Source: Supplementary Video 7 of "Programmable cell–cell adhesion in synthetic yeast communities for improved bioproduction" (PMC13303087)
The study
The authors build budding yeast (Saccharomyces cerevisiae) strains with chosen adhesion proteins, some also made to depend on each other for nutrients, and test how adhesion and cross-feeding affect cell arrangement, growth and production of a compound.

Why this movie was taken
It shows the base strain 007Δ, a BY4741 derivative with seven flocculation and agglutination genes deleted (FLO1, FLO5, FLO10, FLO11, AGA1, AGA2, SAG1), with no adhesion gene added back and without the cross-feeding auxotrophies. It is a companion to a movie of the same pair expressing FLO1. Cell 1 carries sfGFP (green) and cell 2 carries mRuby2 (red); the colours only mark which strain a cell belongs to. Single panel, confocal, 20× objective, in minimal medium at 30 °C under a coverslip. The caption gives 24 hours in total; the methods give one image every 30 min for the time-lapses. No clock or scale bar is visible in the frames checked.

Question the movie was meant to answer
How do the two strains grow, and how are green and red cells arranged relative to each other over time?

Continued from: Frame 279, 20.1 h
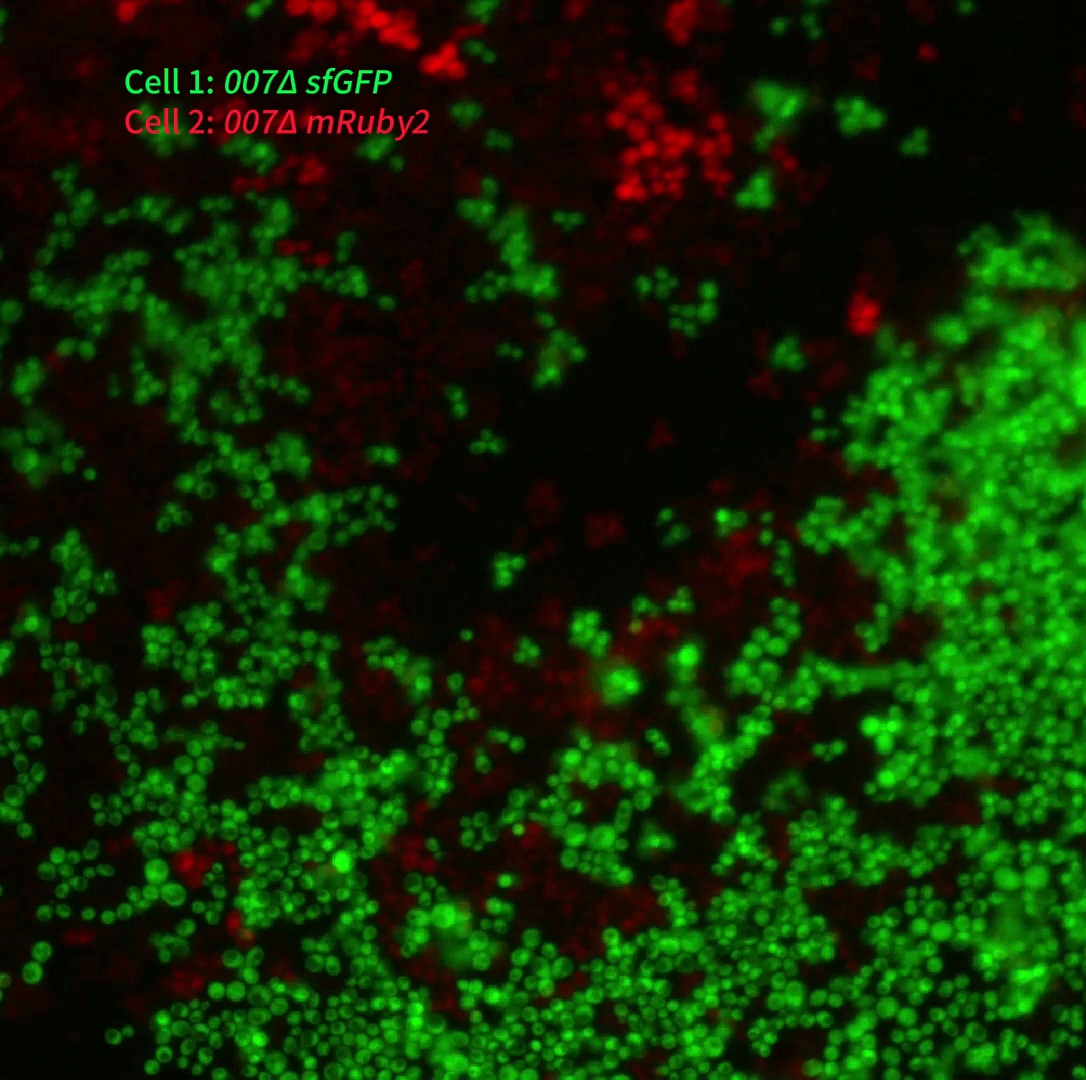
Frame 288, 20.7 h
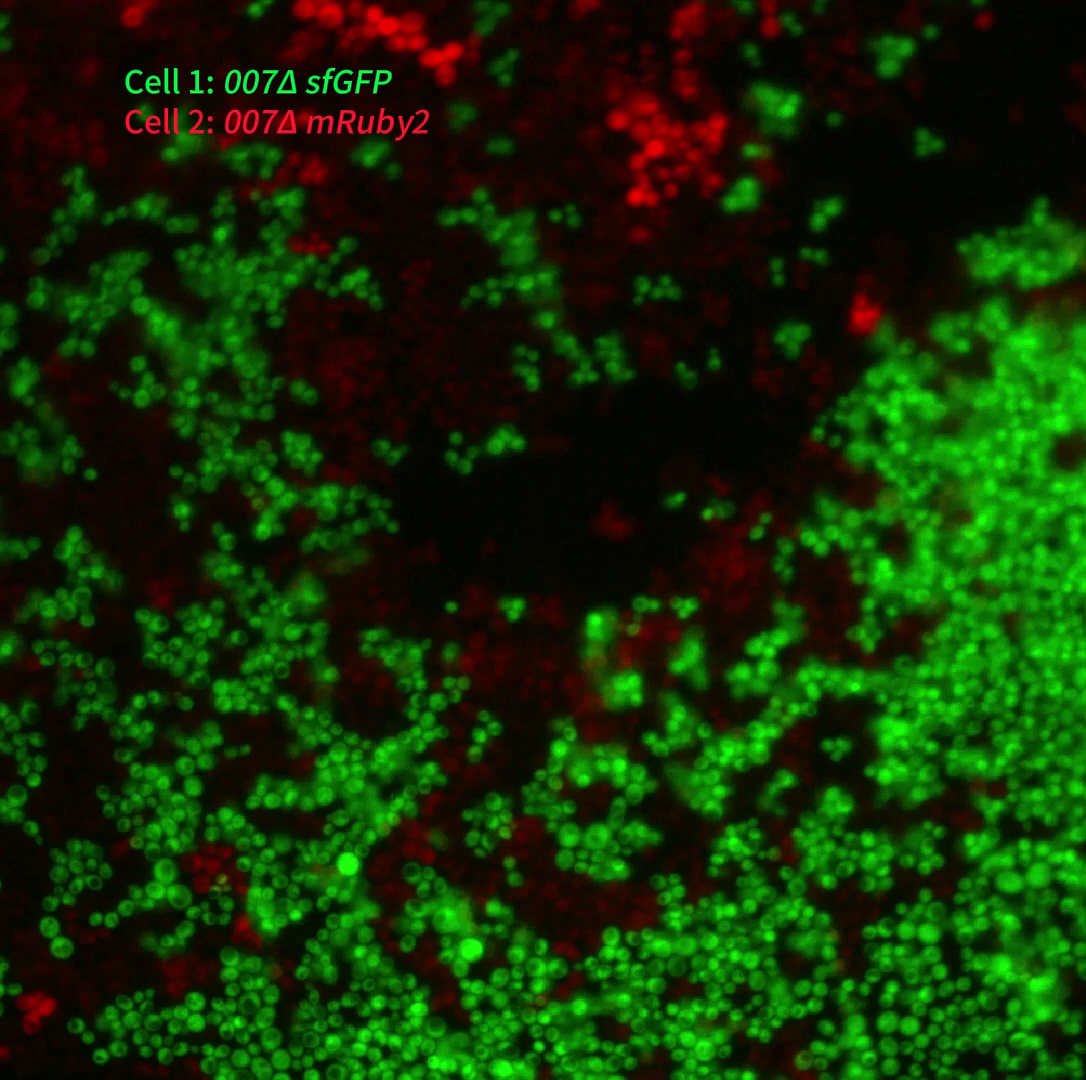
The sfGFP network is now mainly rearranging and filling in, in one step by 20.7 h after a held image. Along the edge of the dense field, a thin chain of sfGFP cells that bridged to the raft has broadened, and the field's edge is fuller and more blurred, so cells are probably stacking as well as spreading. Drift and division could both contribute, and single images cannot separate them.

Packed regions are not rigid: short branches have shifted or reoriented and some gaps have closed while others remain, suggesting neighbours still slide past one another. In open ground near the centre, small sfGFP packets have moved or been replaced, as expected of unbound families.

The flat mRuby2 sheet near the upper edge has stopped loosening and looks slightly more compact, so its earlier opening was not a steady trend. An sfGFP packet stays beside it without intermixing. A small mRuby2 group also appears at the lower-left margin, probably an immigrant.

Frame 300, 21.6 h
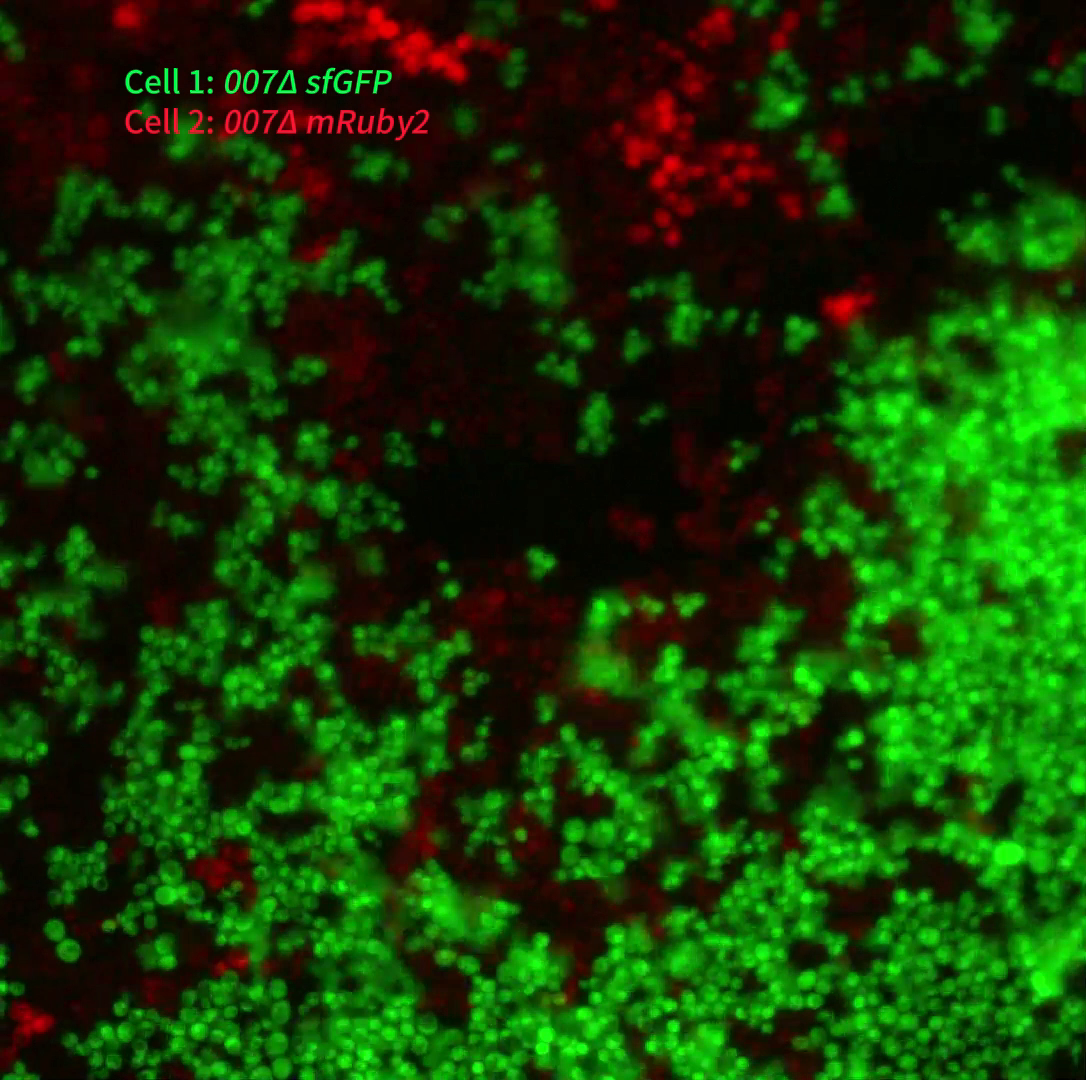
The sfGFP network is thickening into a more continuous mass, while its connections keep being remade. Change comes in two steps, by 21.2 and 21.6 h, with the second larger. Beside the dense field, the chain to the raft first holds its course, then breaks up into broader, blurred masses. A small sfGFP packet sitting alone in the gap below it is displaced by about a cell width, then stays put as a separate body. Blurring has spread, so cells are probably piling up as division and drift add more than one layer can hold. Tight packing therefore still does not lock neighbours together.

The flat mRuby2 sheet near the upper edge loosens again, most clearly by 21.6 h, when single cells and pairs scatter from it. One nearby sfGFP packet shifts away, while the other, on its flank, keeps its place. This again fits weak sibling cohesion and settled neighbours. A small, bright mRuby2 group persists against the dense field's edge but changes shape without visibly intermixing. At the lower-left margin, another pair of large sfGFP cells, much wider than most of their neighbours, stays nearly still and still two cells, as expected if it is arrested.

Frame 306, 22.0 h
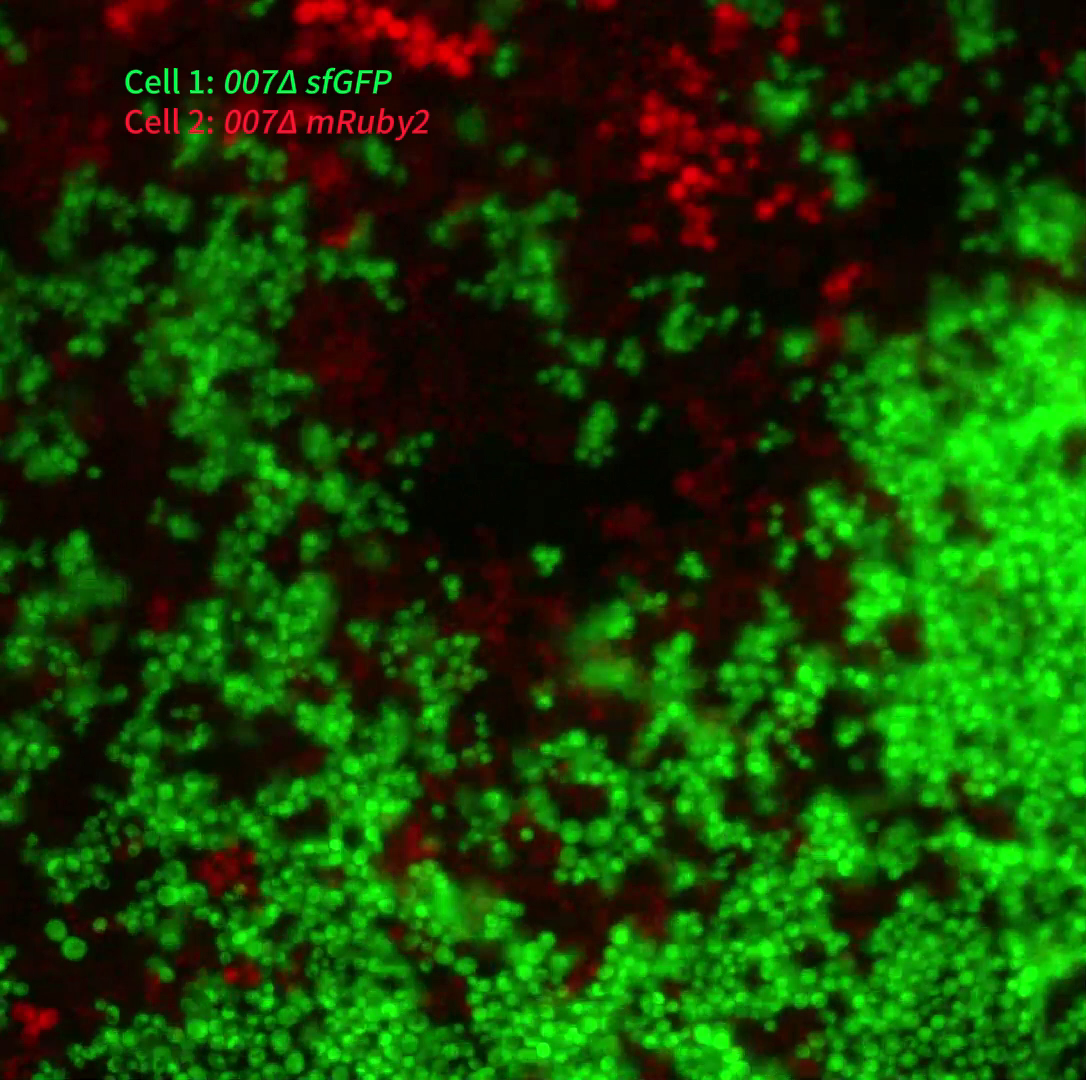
The community goes on changing by local rearrangement. In a single step by 22.0 h, after a held image, most of the sfGFP network shifts by less than half a cell width, much as in the steps of the last two hours, so a strong current is not needed here. Isolated sfGFP packets in the central open ground shift only slightly, while neighbours in crowded areas reshuffle, probably because division and crowding push unbound cells about.

The small, bright mRuby2 group beside the dense sfGFP field gives the clearest result. It lengthens and dims, and its main body slides about two cell widths away from the blurred sfGFP cell it had rested against, with a fainter mRuby2 patch near the field's edge. Its siblings mostly stay together while contact with the other strain opens, so their long proximity did not reflect a durable bond between strains. The flat mRuby2 sheet also redistributes, with a few cells forming a side strand near an sfGFP packet, yet the strains still do not intermix.

Within the sfGFP network, some blurred masses resolve into cells while others blur further, suggesting shifts in depth as well as sideways. The large sfGFP pair at the lower-left margin remains two cells.

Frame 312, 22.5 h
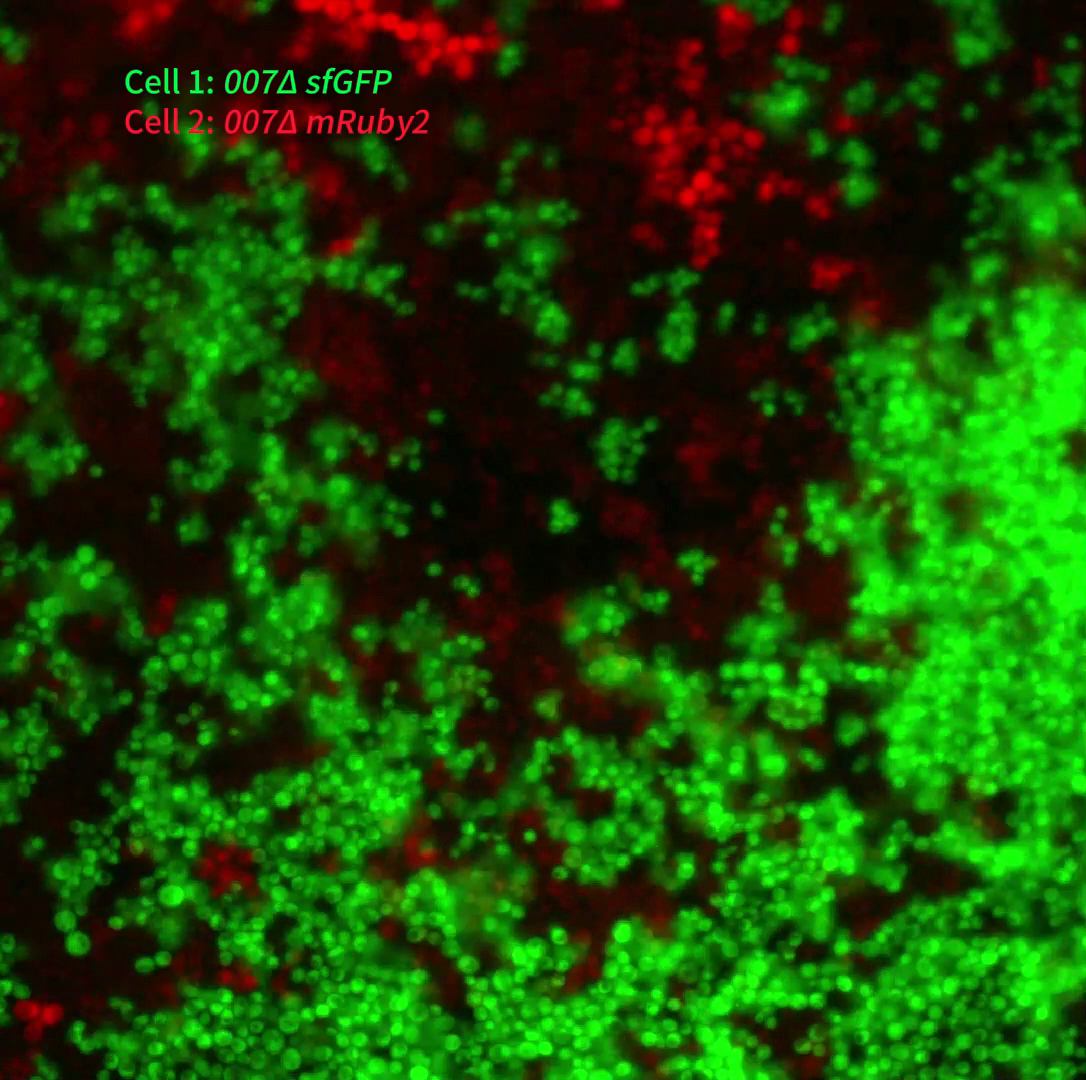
The sfGFP network is filling in and reshuffling by local pushing, with little overall drift. After a held image, everything shifts in one step by 22.5 h. In the central open ground, one small sfGFP packet moves toward the upper edge, its larger neighbour moves the opposite way and a third hardly moves, which a single current could not do. Budding, settling or weak local eddies are likelier. The larger packet now shows more cells, through division or by tipping flatter into focus.

Within the network, a ring of sfGFP cells around a gap keeps its outline but thickens inward, while a distinct branch beside it merges into a broader mass. Growth and sliding neighbours could both do this.

The compact mRuby2 cluster in the lower-left network holds its place without intermixing, probably hemmed in by sfGFP cells. In looser ground, the flat mRuby2 sheet rearranges again. The large sfGFP pair at the lower-left margin shifts slightly and remains two cells, still consistent with arrest.

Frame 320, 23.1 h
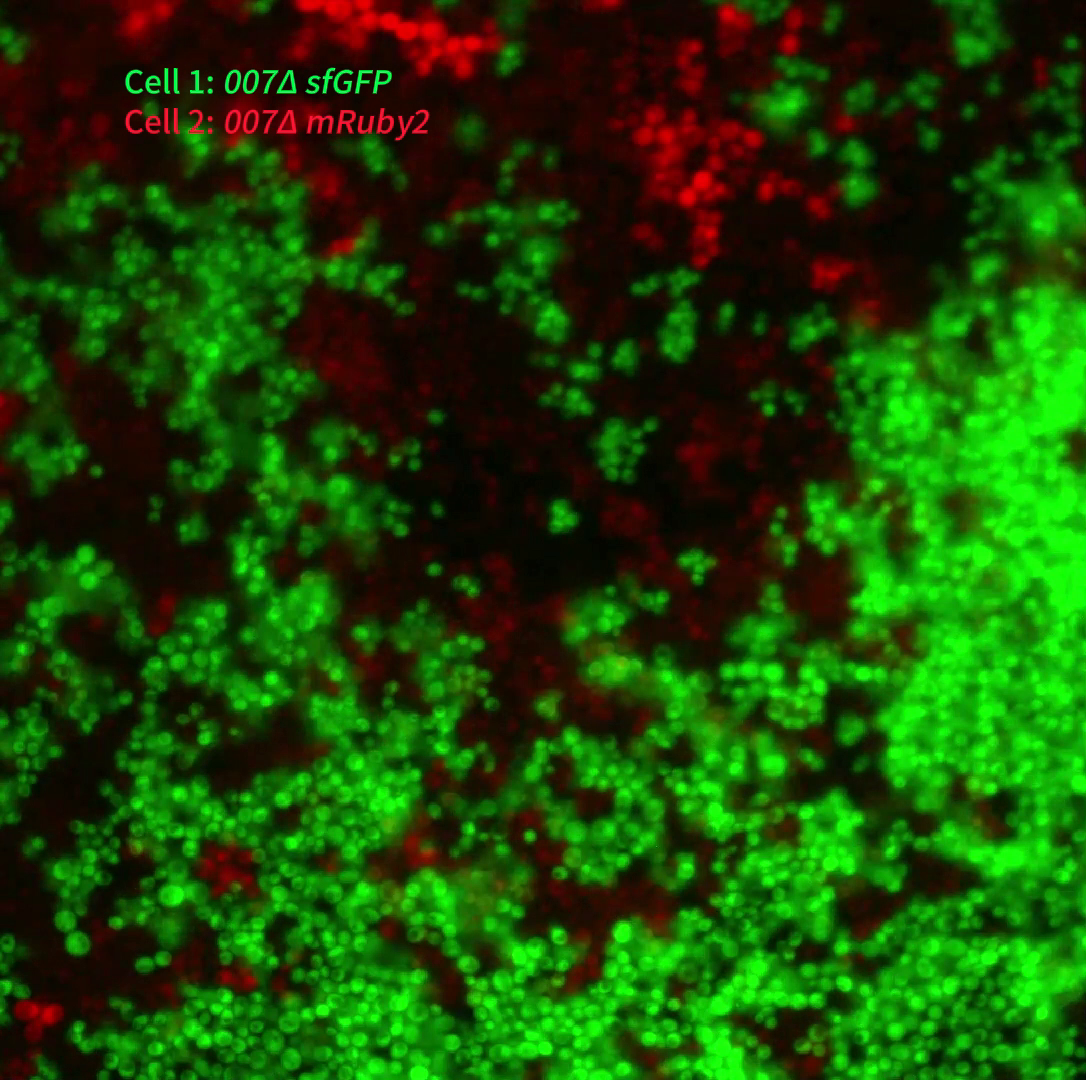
Neither strain visibly grows, divides or moves between 22.5 and 23.1 h. Even the small sfGFP packets in the central open ground, which had just shifted in different directions, keep the same cells in the same orientations, and the loosened mRuby2 sheet keeps every gap. Unbound yeast with free space around them would hardly all freeze at once, so this is almost certainly one image held on screen. The hold slightly outlasts the recent steps, so it may be the last image acquired. It says nothing about nutrient exhaustion, growth arrest or adhesion.

The arrangement therefore stands as at 22.5 h: a porous sfGFP network joined to a dense field, with mRuby2 cells mostly in same-strain patches at its margins and in its gaps. Local descent, uneven immigration and crowding can explain this patchwork without the deleted adhesins, although sfGFP dominance cannot be read as faster growth.

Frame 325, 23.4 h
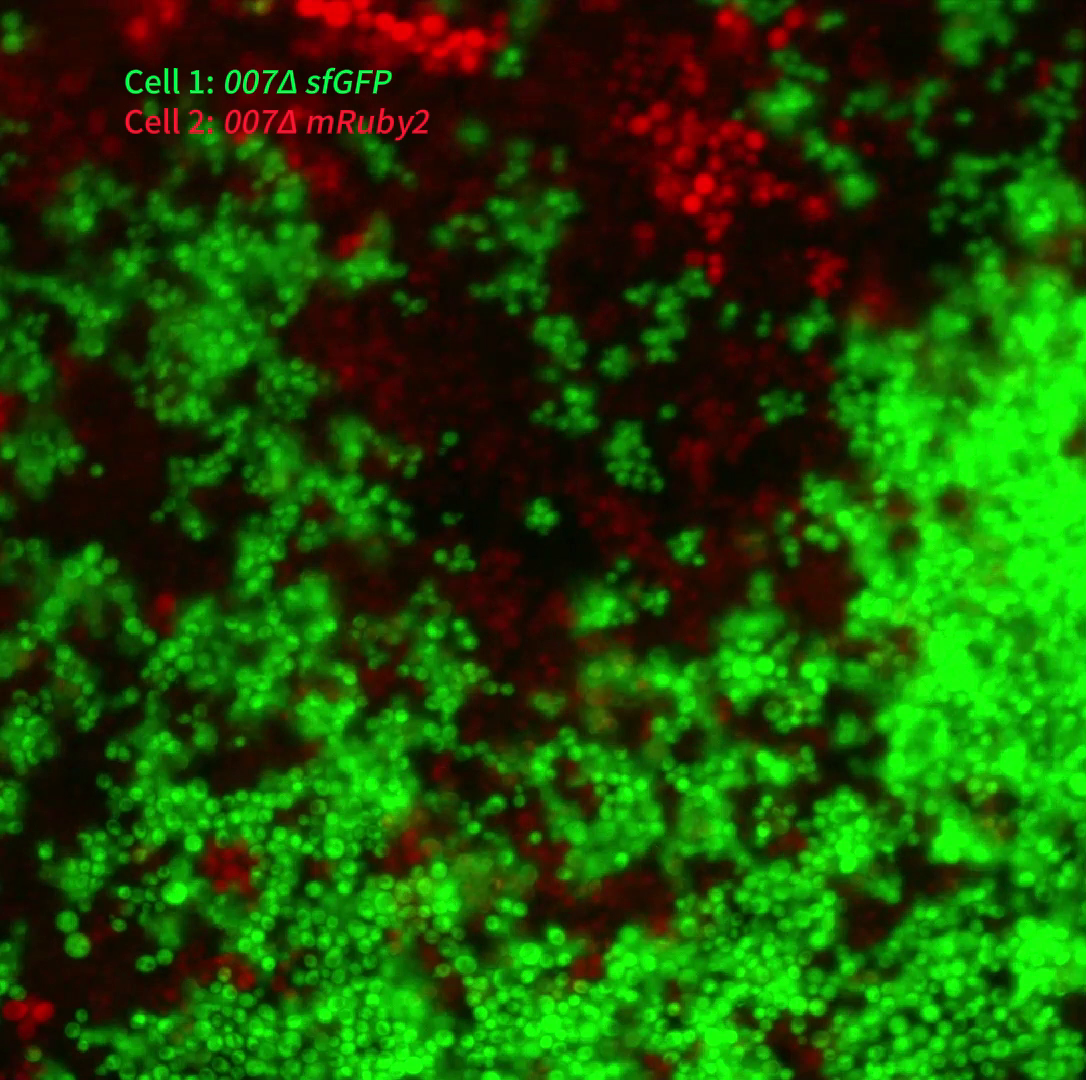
The sfGFP mass is still thickening and reshuffling, so I was wrong that 22.5 h might be the last image: everything changes in one step just after 23.1 h, then holds. Much of the dense field becomes brighter and less resolved, with new bright, blurred masses along its lower side. Cells are probably piling into more layers through division and pushing, although a focus shift could contribute. Nearby, the sfGFP ring loses its clear outline as part of it blurs and its gap shrinks, so packed neighbours remain free to slide.

In open ground, small sfGFP packets shift by only a few cell widths and change shape, as local pushing or weak eddies would produce. The flat mRuby2 sheet spreads into more separate cells, and its lower strand thins, again showing weak sibling cohesion. The compact mRuby2 cluster stays hemmed in within the lower-left network, and the large sfGFP pair at the lower-left margin remains two cells. Close packing has still not produced a cohesive mixed floc.

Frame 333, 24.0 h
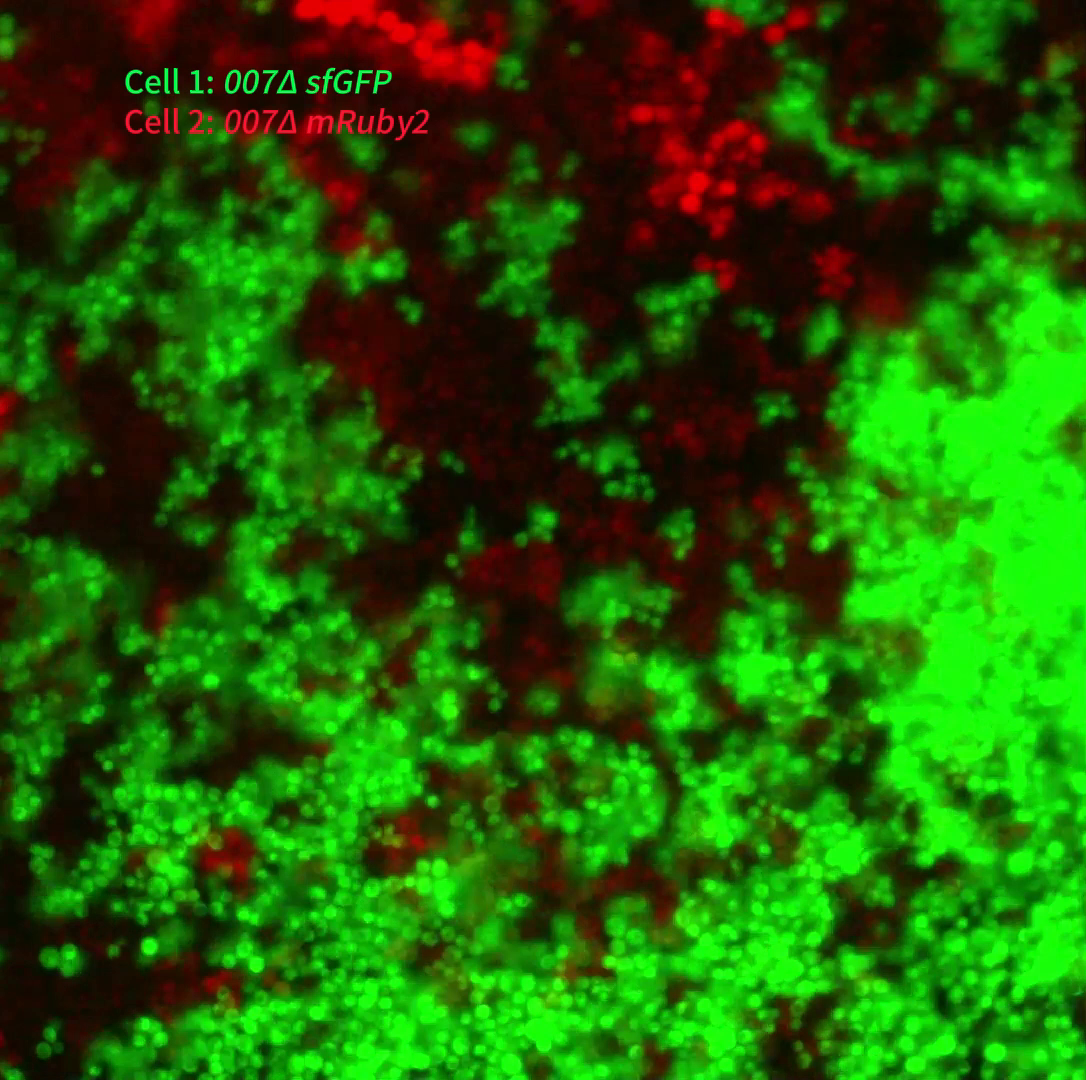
The sfGFP field is still thickening, in two steps (by 23.6 and 24.0 h). Much of it is now too bright and merged to resolve cells, so families are probably piling up as division and pushing continue. Near-saturated signal and a possible focus shift prevent reading this as growth alone.

Looser cells keep rearranging. In the central open ground, small sfGFP packets draw into a ragged column, while near the upper edge others line up as a strand toward the dense field. At the lower-left margin, the large sfGFP pair swings sideways and then blurs, while a bright mRuby2 group slips out of view. Open space lay between them, so this does not test attachment. The mRuby2 sheet tightens and blurs, so its loosening was again reversible, and the sfGFP packet on its flank is still in place. The compact mRuby2 cluster remains hemmed in.

At 24 h the strains form a patchwork, touching at many borders without a cohesive mixed floc. Descent, uneven immigration and crowding suffice to explain it; the FLO1 pair would show what adhesion adds.

